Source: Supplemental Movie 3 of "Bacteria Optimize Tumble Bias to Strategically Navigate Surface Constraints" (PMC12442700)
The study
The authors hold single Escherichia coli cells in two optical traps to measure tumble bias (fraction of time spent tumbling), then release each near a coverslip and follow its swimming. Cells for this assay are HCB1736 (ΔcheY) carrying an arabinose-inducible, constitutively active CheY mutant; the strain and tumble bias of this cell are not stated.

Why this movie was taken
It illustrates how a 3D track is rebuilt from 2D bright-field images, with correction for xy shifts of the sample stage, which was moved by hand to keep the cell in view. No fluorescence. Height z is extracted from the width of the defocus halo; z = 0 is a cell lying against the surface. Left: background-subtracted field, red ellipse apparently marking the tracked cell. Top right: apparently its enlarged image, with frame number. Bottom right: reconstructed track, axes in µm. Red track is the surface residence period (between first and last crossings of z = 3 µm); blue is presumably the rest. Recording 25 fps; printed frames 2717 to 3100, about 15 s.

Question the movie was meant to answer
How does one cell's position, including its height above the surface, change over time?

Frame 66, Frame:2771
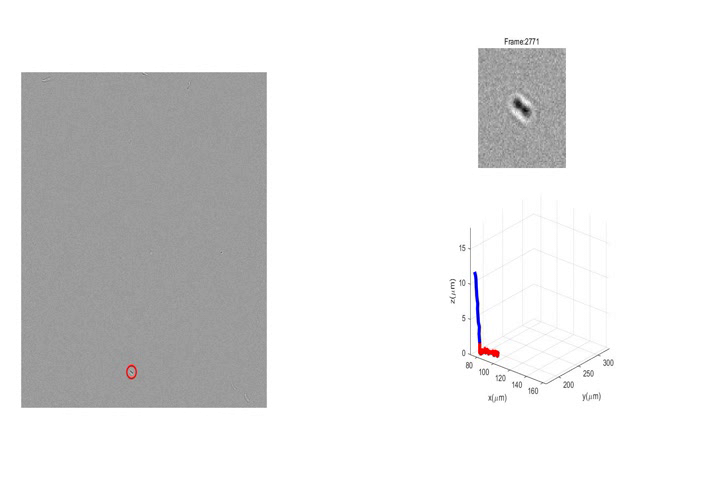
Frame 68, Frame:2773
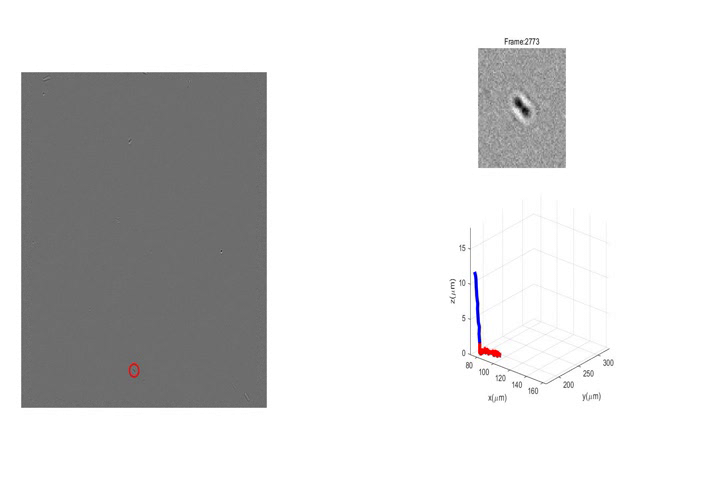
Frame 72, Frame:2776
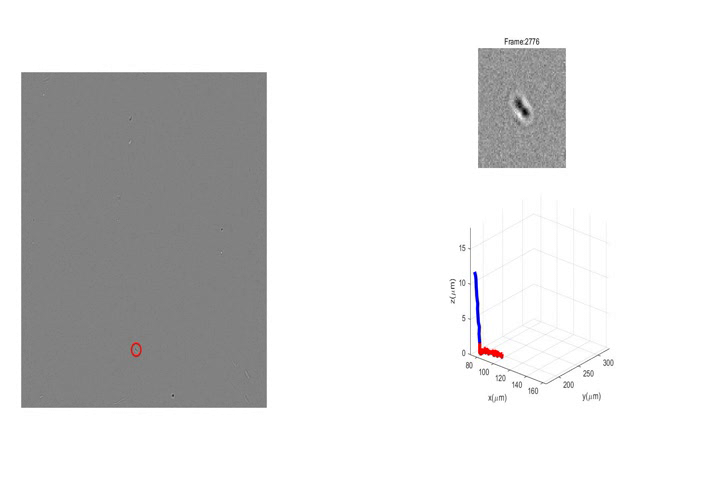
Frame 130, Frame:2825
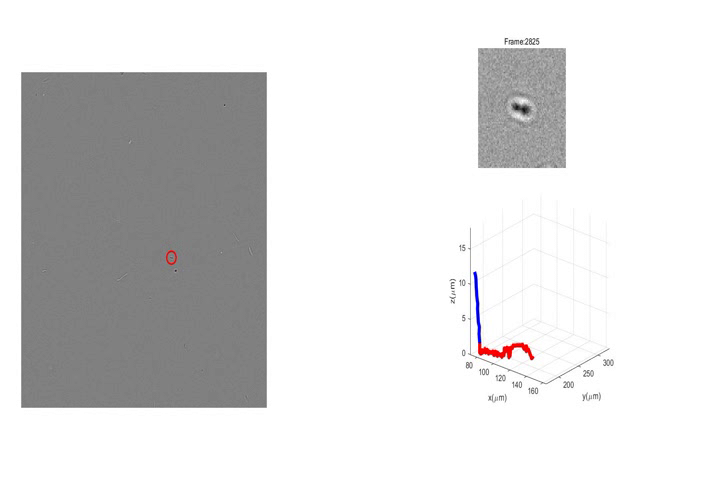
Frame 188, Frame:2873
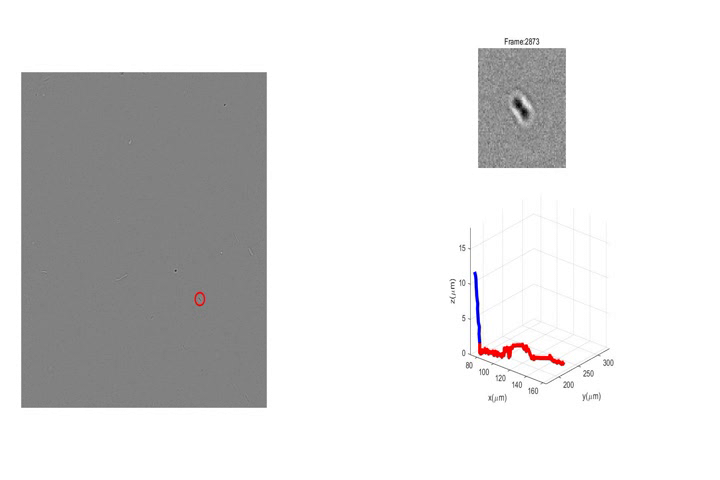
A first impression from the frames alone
The cell seems to detour around a stuck particle and then regain its old heading. Seen: before the encounter the cell's line of travel points close to the dark stuck speck. Near it the path bends to one side, skirts the speck at about a body length (speck and cell share the enlarged view at printed frame 2837, and the speck's halo is still at its edge at 2848), then bends back to nearly the original heading. The notes report slowing to about 12 µm/s and body swings up to about 85° here and favour a weak tumble. Inference: a random tumble has no reason to restore the heading after passing an object, so steric or hydrodynamic scattering by the particle is at least as good an explanation. Known: pusher-type swimmers can be deflected or held by nearby particles and walls. If so, a turn that looks like clockwise switching was caused by the surface.

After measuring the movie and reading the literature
A swimming bacterium's zigzag happens before the speck
In the one pass filmed, a bacterium gliding over glass swerved and returned to its old heading near a stuck speck, but both turns came before it reached the speck and the second steered it closer, so a detour around the speck is not what happened, although the cause of the turns is untested.

A bacterium that swims around an obstacle and then resumes its course would suggest that contact or flow, rather than motor switching, turned it. What could settle this (many passes by known beads, smooth-swimming cells, labelled flagella) is not available: there is one pass by one cell, and neither other movie has another. I rebuilt its path relative to the speck.

The zigzag is real. The cell heads at about 47 degrees, swings to about 5, and returns to 47. The stage did not move.

The geometry argues against a detour. The old course was not aimed at the speck: over 275 fit windows it would have missed by a median of 3.6 µm on the far side, though 13% of windows give a miss below 2 µm. The first turn has reached 20 degrees at 16.5 µm, many body lengths away. The second starts at 8-9 µm, during the approach, and points the cell closer: the projected miss falls from almost 8 to 4.3 µm. At closest approach, 4.3-4.5 µm, the cell keeps its normal speed and drifts only about ten degrees. In this one pass, all the sharp turning is over before the speck is reached.

What did turn the cell is inferred. The second turn looks like a weak tumble, with speed falling to about 0.6 of the median and a wide body swing. The first does not clearly: speed falls only to 0.73-0.81 of the median and the body swing is ordinary. A curved run or passive reorientation is therefore a serious rival for the first turn, although the descent towards the glass seems to begin after it.

Some results go against a simple dismissal. Recovering the old heading is uncommon elsewhere in this track: 12-17% of overlapping windows, and 1 of 5 or 0 of 2 separate swing pairs depending on smoothing. A similar excursion at frames 179-219, 22-41 µm away, appears in one search but is not isolated by the other. Turning is highest at 6-10 µm, from this single event. So the neat recovery remains a modest coincidence. Yet 6 of 8 large swings lie 38-107 µm from the speck, so this cell turns without one.

Work with beads on glass finds most passes uneventful and tumble-collisions slowing at the bead (PMC6739365); this pass resembles the former. Turns of about 40 degrees fit known tumble angles. The source paper uses such impurities only to correct stage shifts; its four figures and its supplementary captions show no obstacle effect. Height during the pass is suspiciously flat and should not be relied on.

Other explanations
(a) Steric deflection: about 2%. Closest approach 4.3 µm; the speck's dark core is about 2-2.5 µm in a defocused image; the turn back is towards it.
(b) Hydrodynamic effect of the speck on either turn: about 6%. For: heading change within 6-10 µm is the highest of the distance bands (19.9 degrees, n = 15 frames, all one event), and the second turn is towards the speck. Against: the first turn at 16-20 µm is far outside a plausible range (established physics, not measured).
(c) Passive reorientation as the cell comes down from about 2 to 1 µm, or a curved run: about 40% for the first turn, whose tumble signature is weak. The turn (frame 109 on) begins before the fall in z (after frame 123), which counts against descent as the trigger. It explains the second turn poorly.
(d) xy tracking or stage artefact: below 1%. z during the pass is probably not measured.

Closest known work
PMC6739365 (opened, passages read) is nearest: E. coli near glass with fixed 3 µm beads; most passes are forward scattering with little change in speed or direction, the rest tumble-collisions with slowing at the obstacle. Same: stuck micron-sized object, uneventful pass. Differs: here the slowing and turns precede the pass at 8-20 µm. Nothing is left as new.
PMC8291660 (opened): tumble angles skewed to small values; bulk swimming, no obstacle.
PMC5082759 (opened): near-surface tumbles defined by a speed drop with a direction change; surface confines tumble angles; uses flow and many cells.
PMC10206458 (abstract only): Paramecium and pillars.

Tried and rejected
Detour around the speck: rejected. Stage or tracking artefact: rejected for xy. Excess turning within 6 µm: not found, although the same measure sees turns elsewhere. My first statement that equal out-and-back bends are as common elsewhere: narrowed after the separate-swing count. My first statement that both turns carry a tumble signature: withdrawn for the first turn. A faint blob crossed at frames 83-93 left the heading at 45, 46 and 53 degrees, weak because its height is unknown. Other movies could not test it.

